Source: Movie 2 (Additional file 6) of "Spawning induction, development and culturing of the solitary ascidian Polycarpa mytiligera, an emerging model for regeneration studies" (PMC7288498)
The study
The authors collect adults of this solitary ascidian in the Gulf of Aqaba, Red Sea, obtain gametes by natural spawning in aquaria, and describe the early life stages from swimming larva to juvenile by light and confocal microscopy, histology and immunolabelling.

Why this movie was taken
It belongs to the basic description of the larva and the stages that follow it. Live larvae are filmed in one greyscale light-microscopy view, with no fluorescent marker and no stated treatment; two are in the field at the start. The larva has an anterior trunk and a posterior tail. The trunk carries three anterior adhesive papillae and a sensory vesicle with a single pigmented sensory organ. A two-layered tunic covers the epidermis, its inner layer containing large brown/yellow cells. The printed clock (hours:minutes) runs from 00:00 to 02:20. Frame interval is not stated. Scale bar 200 µm. The black side bands are not part of the image.

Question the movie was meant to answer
Does the body form of the larvae change over this period, and if so, which parts, how and when?

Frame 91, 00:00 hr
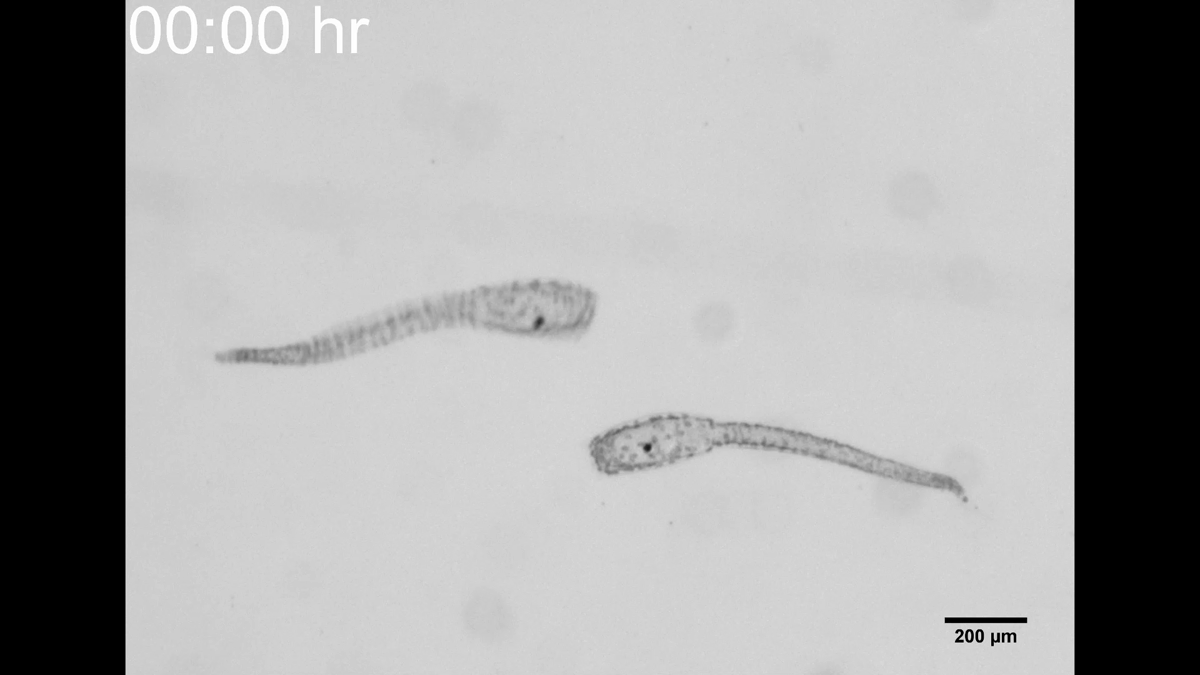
These two animals are ascidian tadpoles, a swimming stage that does not feed and whose job is to find a place to settle. The trunk holds the papillae, the sensory vesicle and the rudiments of the juvenile, while the tail is the motor: in ascidian larvae generally, flanking muscle bends a stiff notochord under control of a dorsal nerve cord. The tail is useful only for swimming, so at metamorphosis ascidians typically pull it into the trunk and recycle it. The trigger is usually adhesion sensed by the papillae. Contraction, of the tail epidermis in Ciona, supplies the force while a wave of cell death runs from tail tip to trunk (PMC10923776), although most withdrawn tail cells are also reported to be still alive (PMC11988888). The movie asks whether these larvae begin that change, and which part moves first.

At time zero both still have the full larval body plan. Each is roughly 0.9 mm long, about two-thirds of it a slender tail that leaves the trunk at a sharp shoulder, so neither shows obvious resorption. The single pigmented sensory organ stands out in each trunk, and the dark flecks along the body outline are probably the tunic's large pigmented cells. The lower larva's tail tip is hooked, which could be posture, the shape of the tunic around it, or an early change; a very faint thread, probably tunic, continues the hook beyond the last pigmented cell. The papillae are not resolved, so attachment cannot be judged.

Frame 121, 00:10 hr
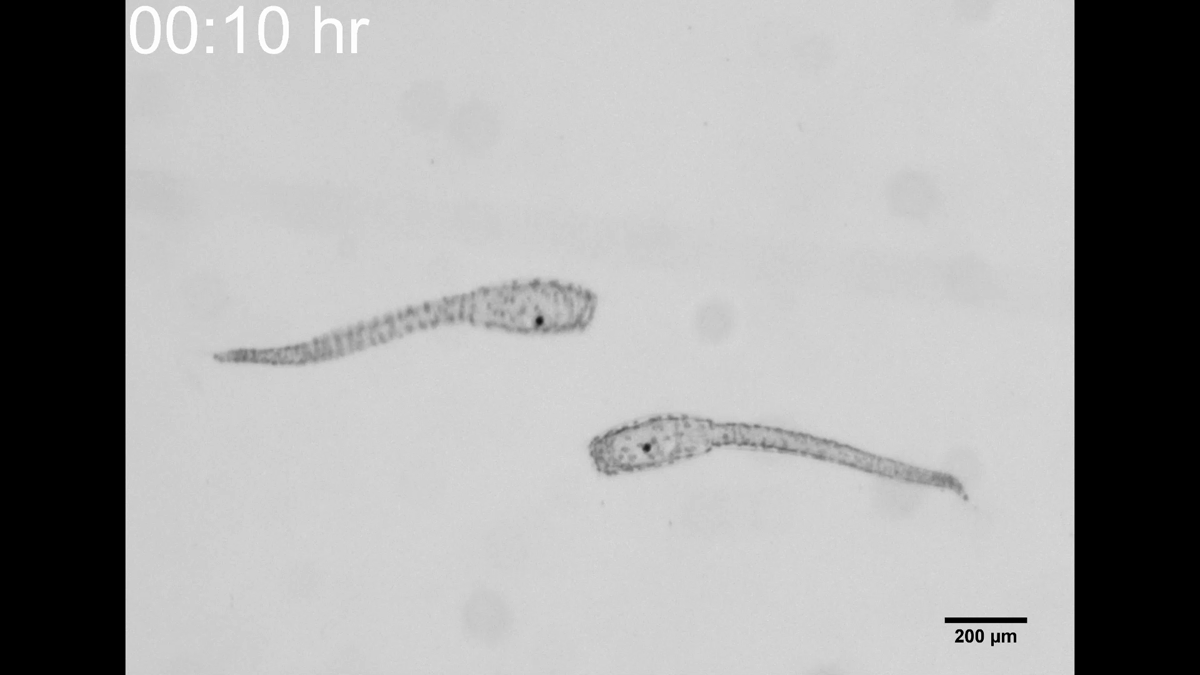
Neither larva has begun to reshape its body in these first ten minutes. Each tail keeps its full length and the trunks keep their outline, so no visible resorption is under way.

Both animals also hold almost the same place and heading, so they are not swimming freely. They may be resting on the bottom or already held by their papillae; the frames cannot separate these, and stillness alone does not prove settlement. The upper larva's smeared outline has sharpened without a lasting change of shape, and separate dark flecks, probably tunic cells, now show over much of its trunk and tail. Crosswise streaks remain at the front of the trunk and along the middle of the tail, so whatever smeared it has weakened rather than stopped. That fits a body twitching less strongly during this exposure, though a small focus shift is also possible.

The lower larva's hooked tail tip persists, which argues against a passing flick. It has not advanced toward the trunk, so a fixed posture or tunic fold remains as likely as early retraction.

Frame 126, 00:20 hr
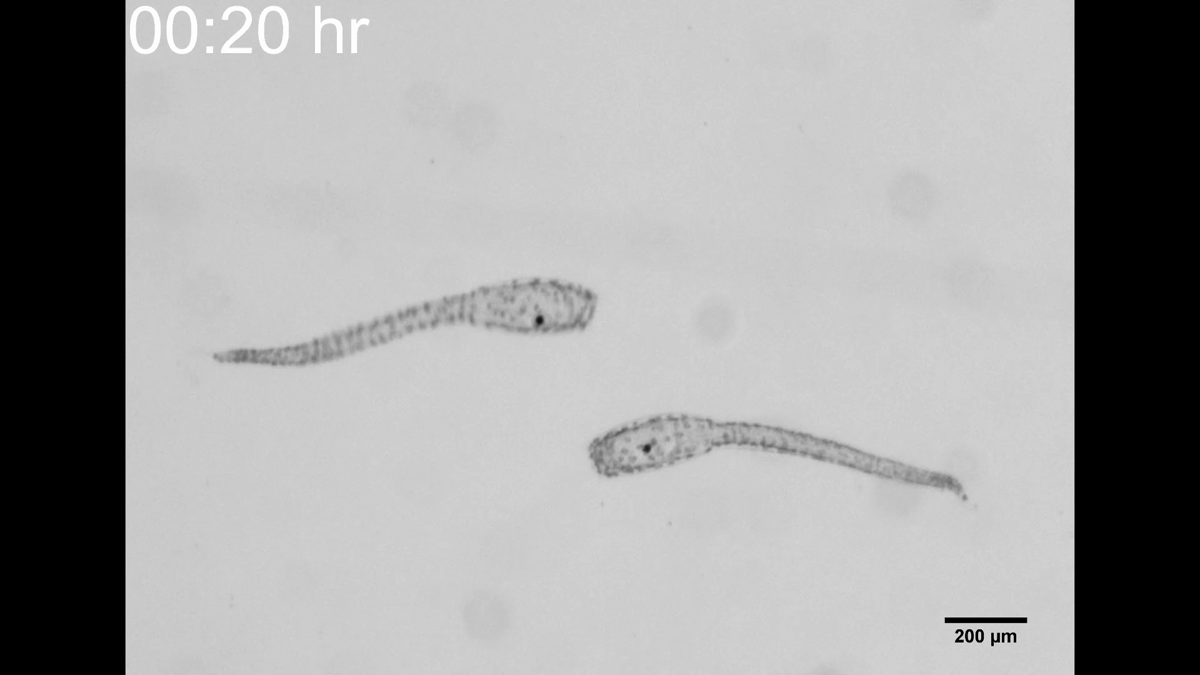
Both larvae keep their full tadpole form through twenty minutes, so neither has visibly started tail resorption. The tails keep their length, taper and sharp junction with the trunk, and even the bends along them are unchanged. The swimming muscles are therefore producing no lasting change in posture, although brief twitches could fall between frames.

In other ascidians, larvae that have attached commonly wait before the tail retracts, and a quiet period like this would fit such a delay. It would equally fit larvae that are simply resting and not yet committed, since attachment still cannot be seen. The tunic's probable pigmented cells also stay in much the same pattern along trunk and tail, giving no sign that the covering is bunching up or sliding over a shortening body. The lower larva's hooked tail tip is again unchanged, which makes a stable posture or tunic fold somewhat more likely than active retraction.

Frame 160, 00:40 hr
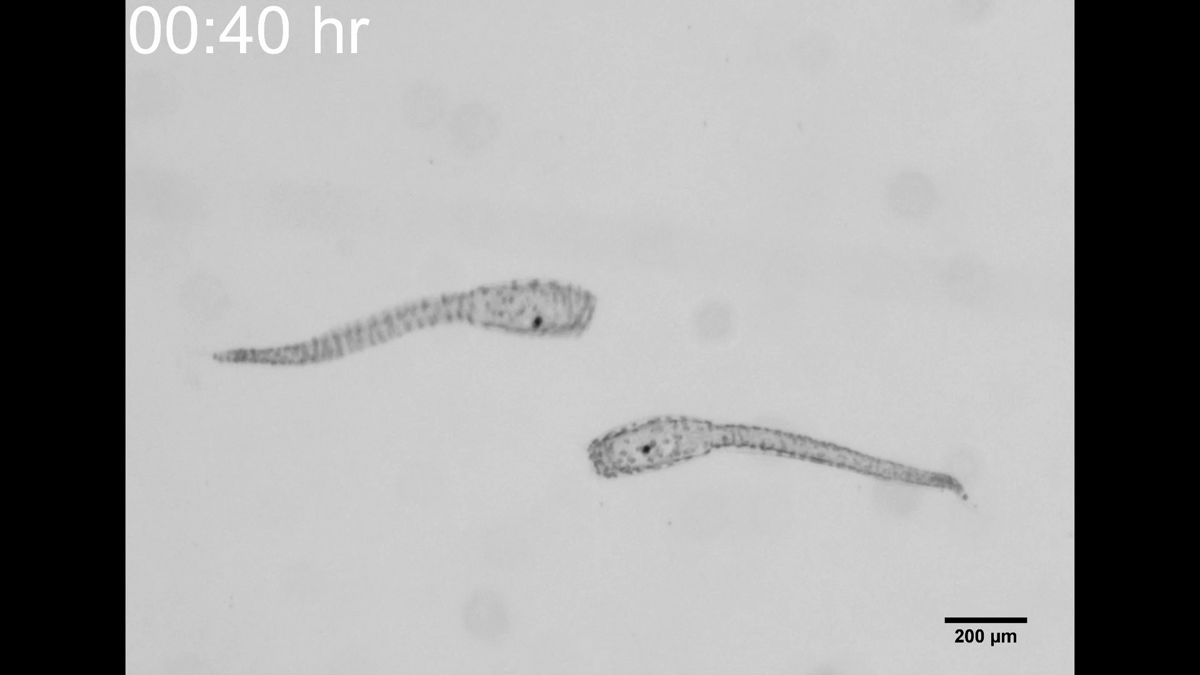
Neither larva has begun resorbing its tail after forty minutes. Both tails keep their length and their narrow junction with the trunk, and the lower larva's hooked tip has not advanced.

The only difference is in the upper larva, where by 00:30 the pigmented sensory organ sits very slightly further back and the crosswise streaks, never quite absent at the trunk front and middle of the tail, have strengthened again. Its outline and both ends stay put, so this is probably a slight roll or twitch of a living body, or a small focus change, rather than tissue shortening. The streaks could suggest a wrinkling tunic, but the tail behind them is no shorter, and retraction should shorten it.

The lower larva's tunic cells hold their pattern, so its covering is not visibly sliding or gathering. If internal preparation for metamorphosis is under way, it has not yet produced a visible change in body form, and attachment remains unresolved.

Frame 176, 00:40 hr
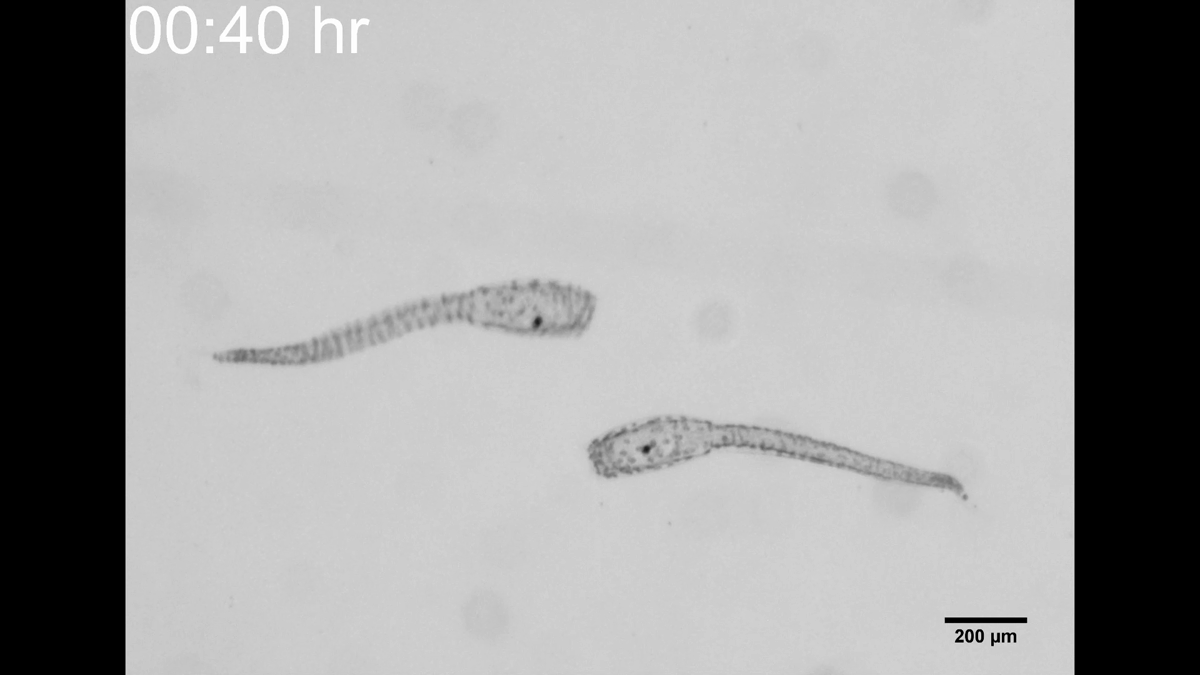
The larvae show no change here, and little or no biological time has passed: the clock still reads 00:40, and both animals match down to the individual tunic flecks, so this is probably the same exposure held on screen. It therefore adds nothing to the case for a quiet delay before metamorphosis.

Both larvae remain complete tadpoles, with the tail at full length behind the trunk. The crosswise streaks on the upper larva and the hooked tail tip of the lower one also look the same, but a held image cannot show whether the streaks come from a passing twitch or from lasting wrinkling of the tunic. Only a later exposure can separate these, by showing whether the streaks fade or the tail begins to shorten.

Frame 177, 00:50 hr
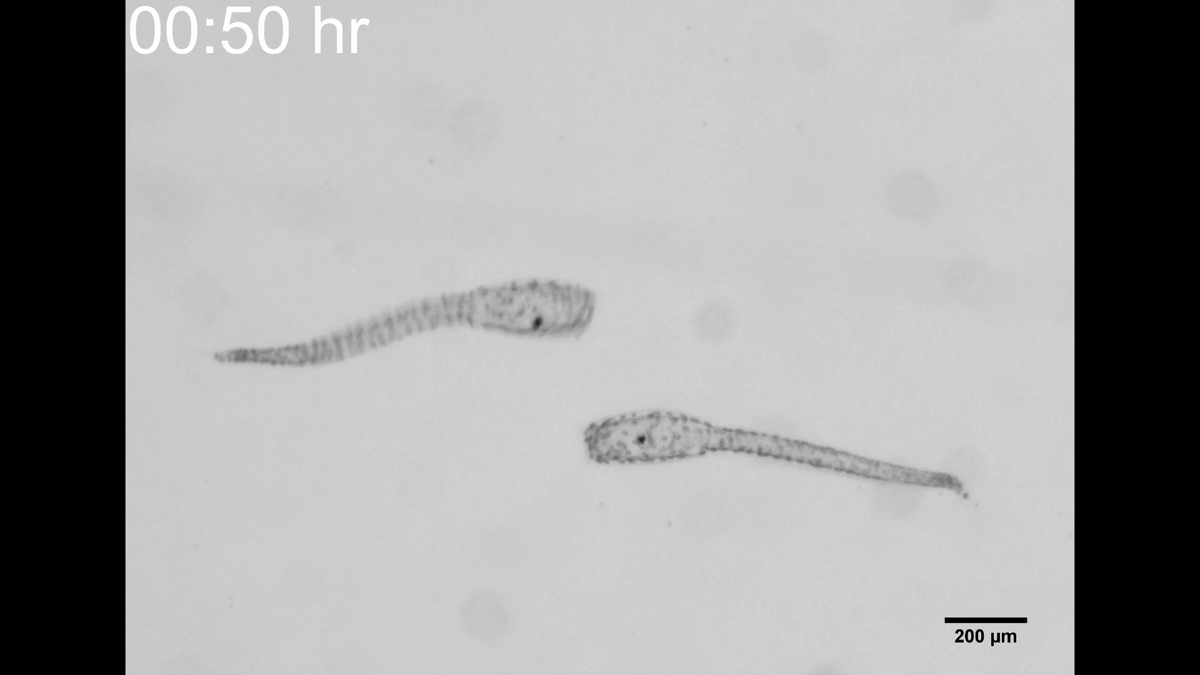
The lower larva has moved its trunk without starting to shorten its tail. The trunk swung a few tens of micrometres sideways about the tail base, carrying the pigmented sensory organ with it, while the hooked tail tip stayed in place. The bend at the tail base opened, so the body is straighter but no shorter, and the tunic cells kept roughly their pattern. A contraction or relaxation of muscle at the tail base probably did this, although passive drift cannot be excluded. Because the front end moved while the tail tip held, firm papillary adhesion looks less likely for this animal; a flexible attachment remains possible.

The upper larva also keeps its full tail, but its crosswise streaks persist in a new exposure. I earlier favoured a brief twitch or roll; a single brief twitch now fits poorly, leaving lasting tunic wrinkling, a held roll or focus change, or repeated twitching. Without shortening, wrinkling is not evidence of resorption.

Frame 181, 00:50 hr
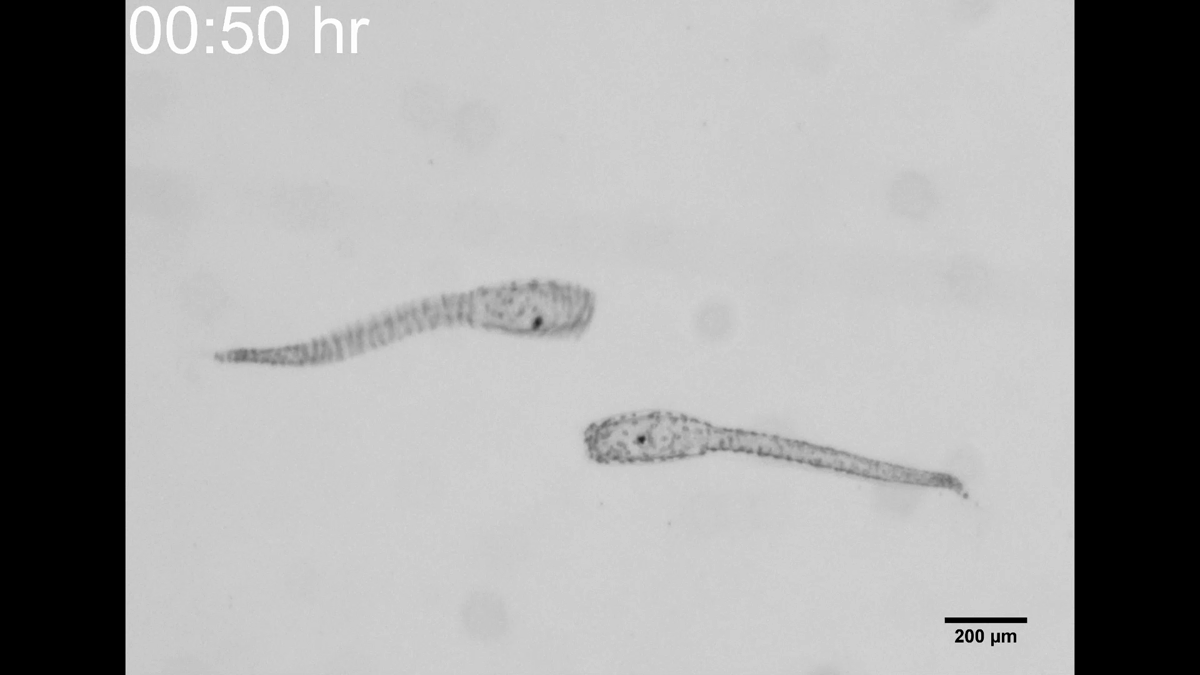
Neither larva changed here, and because the clock still reads 00:50 and the tunic flecks match one for one, this is probably the same exposure held on screen. The stillness therefore says nothing new about a delay before metamorphosis, or about whether the lower larva's trunk settled after its swing.

Both animals remain complete tadpoles with full-length tails. In the upper larva the crosswise streaks are strongest at the front of the trunk and along the middle of the tail, while the flecks in the rear trunk and the pigmented sensory organ stay fairly compact. That uneven pattern would fit local folds in the tunic, or a body flexing or beating in place during the exposure so that some regions moved more than others; it fits less well with a uniform focus change. A held image cannot decide between them, and neither would by itself show that resorption has begun.

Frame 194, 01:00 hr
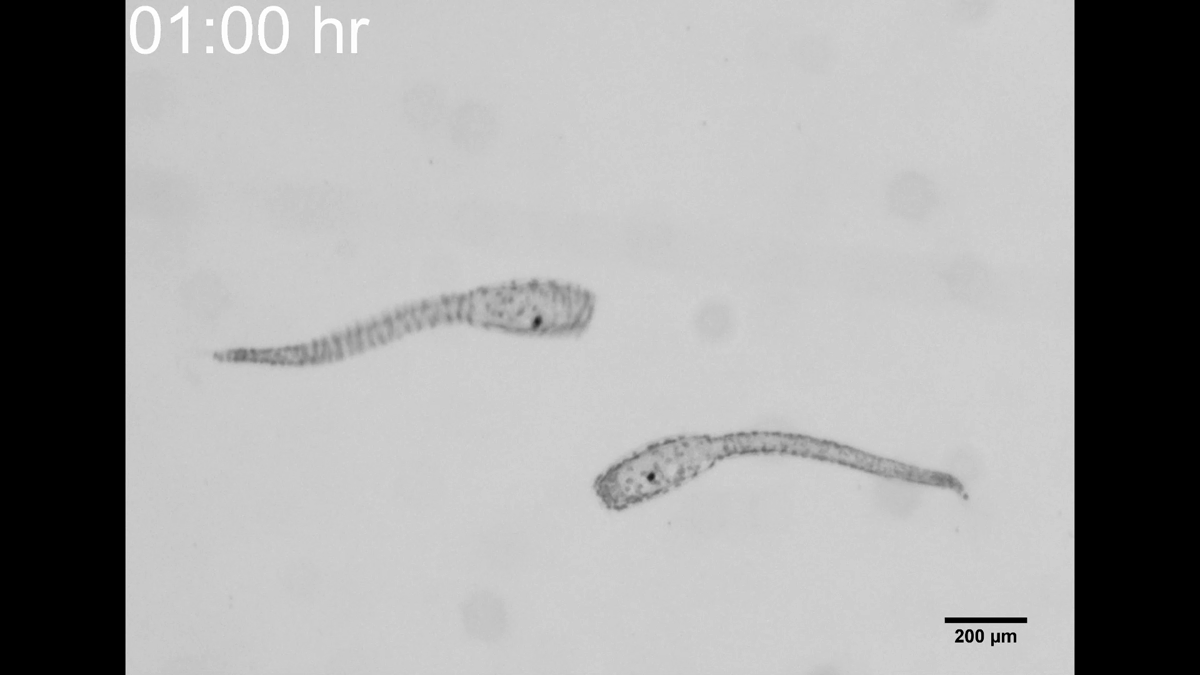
The lower larva is changing posture without yet shortening: it has bent the front half of its tail into an arch and swung its trunk sideways. The anterior end moved about 140 µm and the pigmented sensory organ went with it, yet the distance along the body is essentially unchanged, so the tail has curved without losing length. Tail muscle contracting on the inner side of the arch, against a notochord that keeps its length, would produce this, though a passive push cannot be excluded. In Ciona a bend at the junction of trunk and tail also marks the start of tail absorption (PMC7578030), so an early step of metamorphosis is possible; this bend is spread over the front half of the tail rather than sharp at the junction. The crisp outline suggests it was held during the exposure.

The hooked tail tip again stayed fixed. This second, larger swing weakens firm adhesion by the papillae and hints that the tail end, or the tunic around it, is caught on the substrate.

The upper larva keeps its length, position and crosswise streaks. Their near-identical pattern makes tunic folds or a sustained roll somewhat likelier than repeated beating, but neither larva shows visible resorption after an hour.

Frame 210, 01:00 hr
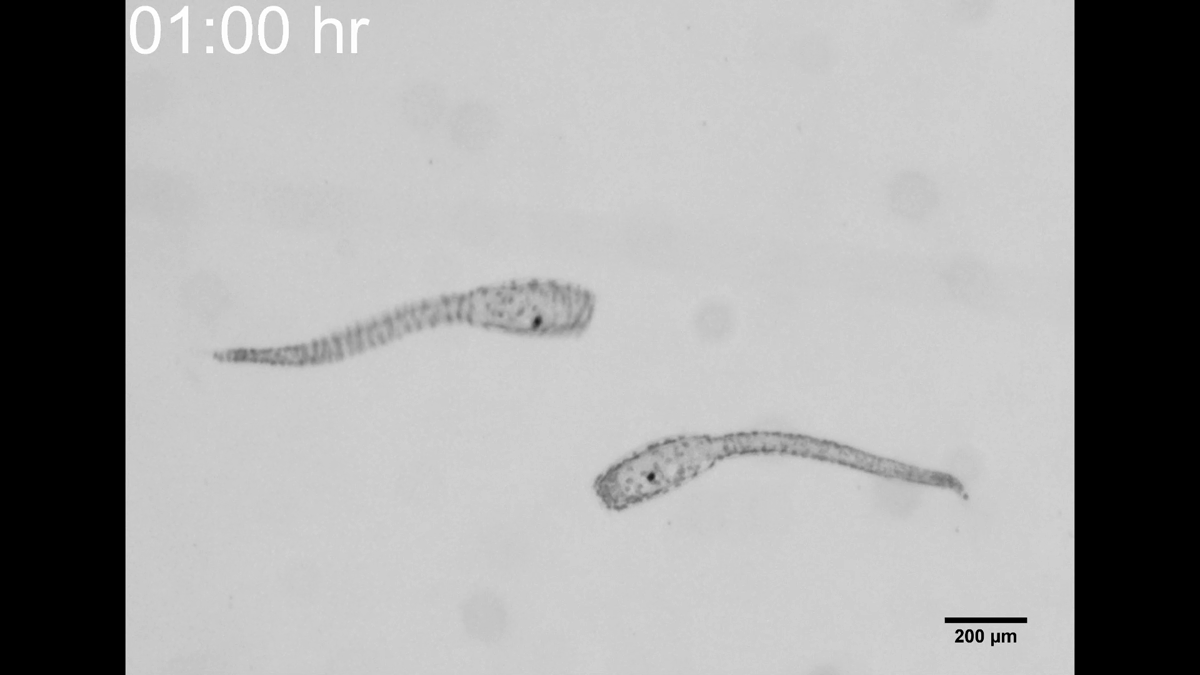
Neither larva changes here. The clock stays at 01:00 and the tunic flecks match one for one, so this is probably the same exposure held on screen, and it cannot show whether the lower larva keeps its arched tail or relaxes it. Both remain complete tadpoles with full-length tails.

The upper larva's margins are softest where its crosswise streaks are longest, at the front of the trunk and along the middle of the tail, while the rear trunk and tail tip stay sharper. Folds in the tunic should leave a crisp, scalloped edge, whereas a body flexing from side to side smears each pigmented cell across its axis except near points that move little. I therefore now rate small, repeated muscle-driven flexing at least as likely as the tunic folds or sustained roll favoured in my last note. If so, its tail muscle is probably still working, with no sign of resorption.

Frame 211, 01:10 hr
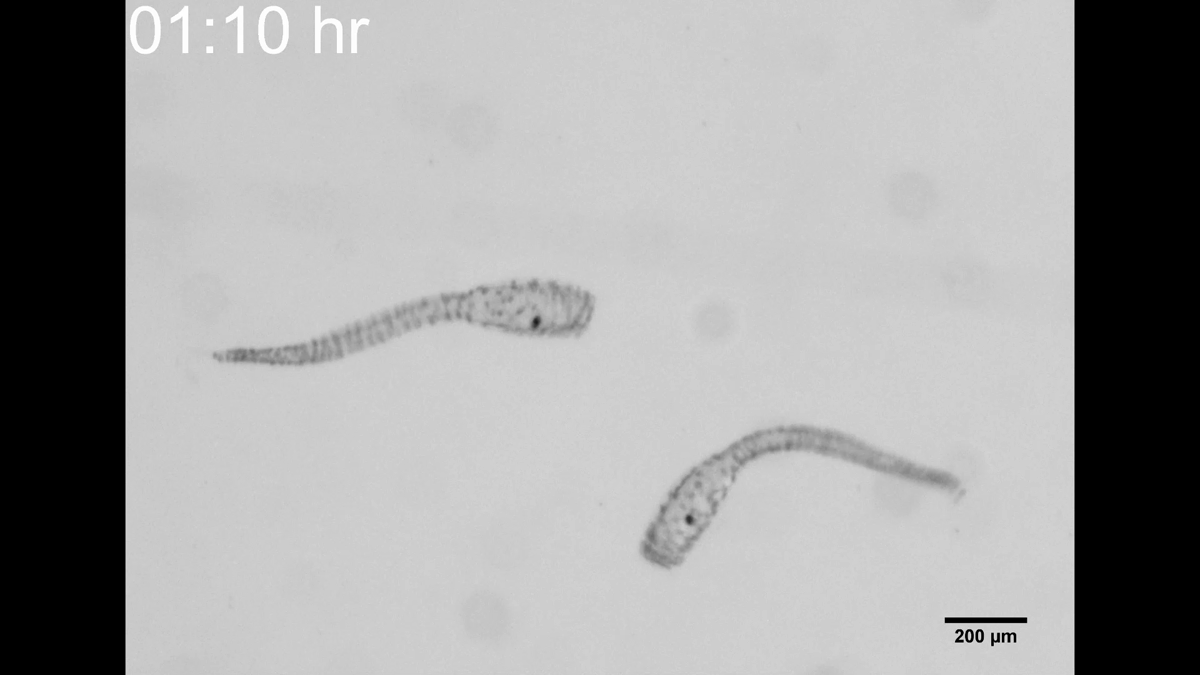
The lower larva is bending harder, with no sign that it is resorbing its tail. Its trunk has turned about another 30° in the same direction, deepening the arch in the front half of the tail and carrying the anterior end roughly 200 µm. Measured along the curve, body length is unchanged within a few percent, and the tail base keeps its narrow shoulder. Muscle shortening on the concave side, against a notochord that keeps its length, probably holds this bend.

Tunic cells at the front of this trunk and along the tail now smear crosswise, while the pigmented organ stays compact. That resembles the upper larva's streaks and, in an animal clearly changing posture, strengthens the reading of small, repeated flexing over tunic folds. The tail tip stays in place but its hook is blurred, so it is probably loosely held rather than rigidly caught.

The upper larva keeps its length and posture, with its streaks slightly weaker along the tail.

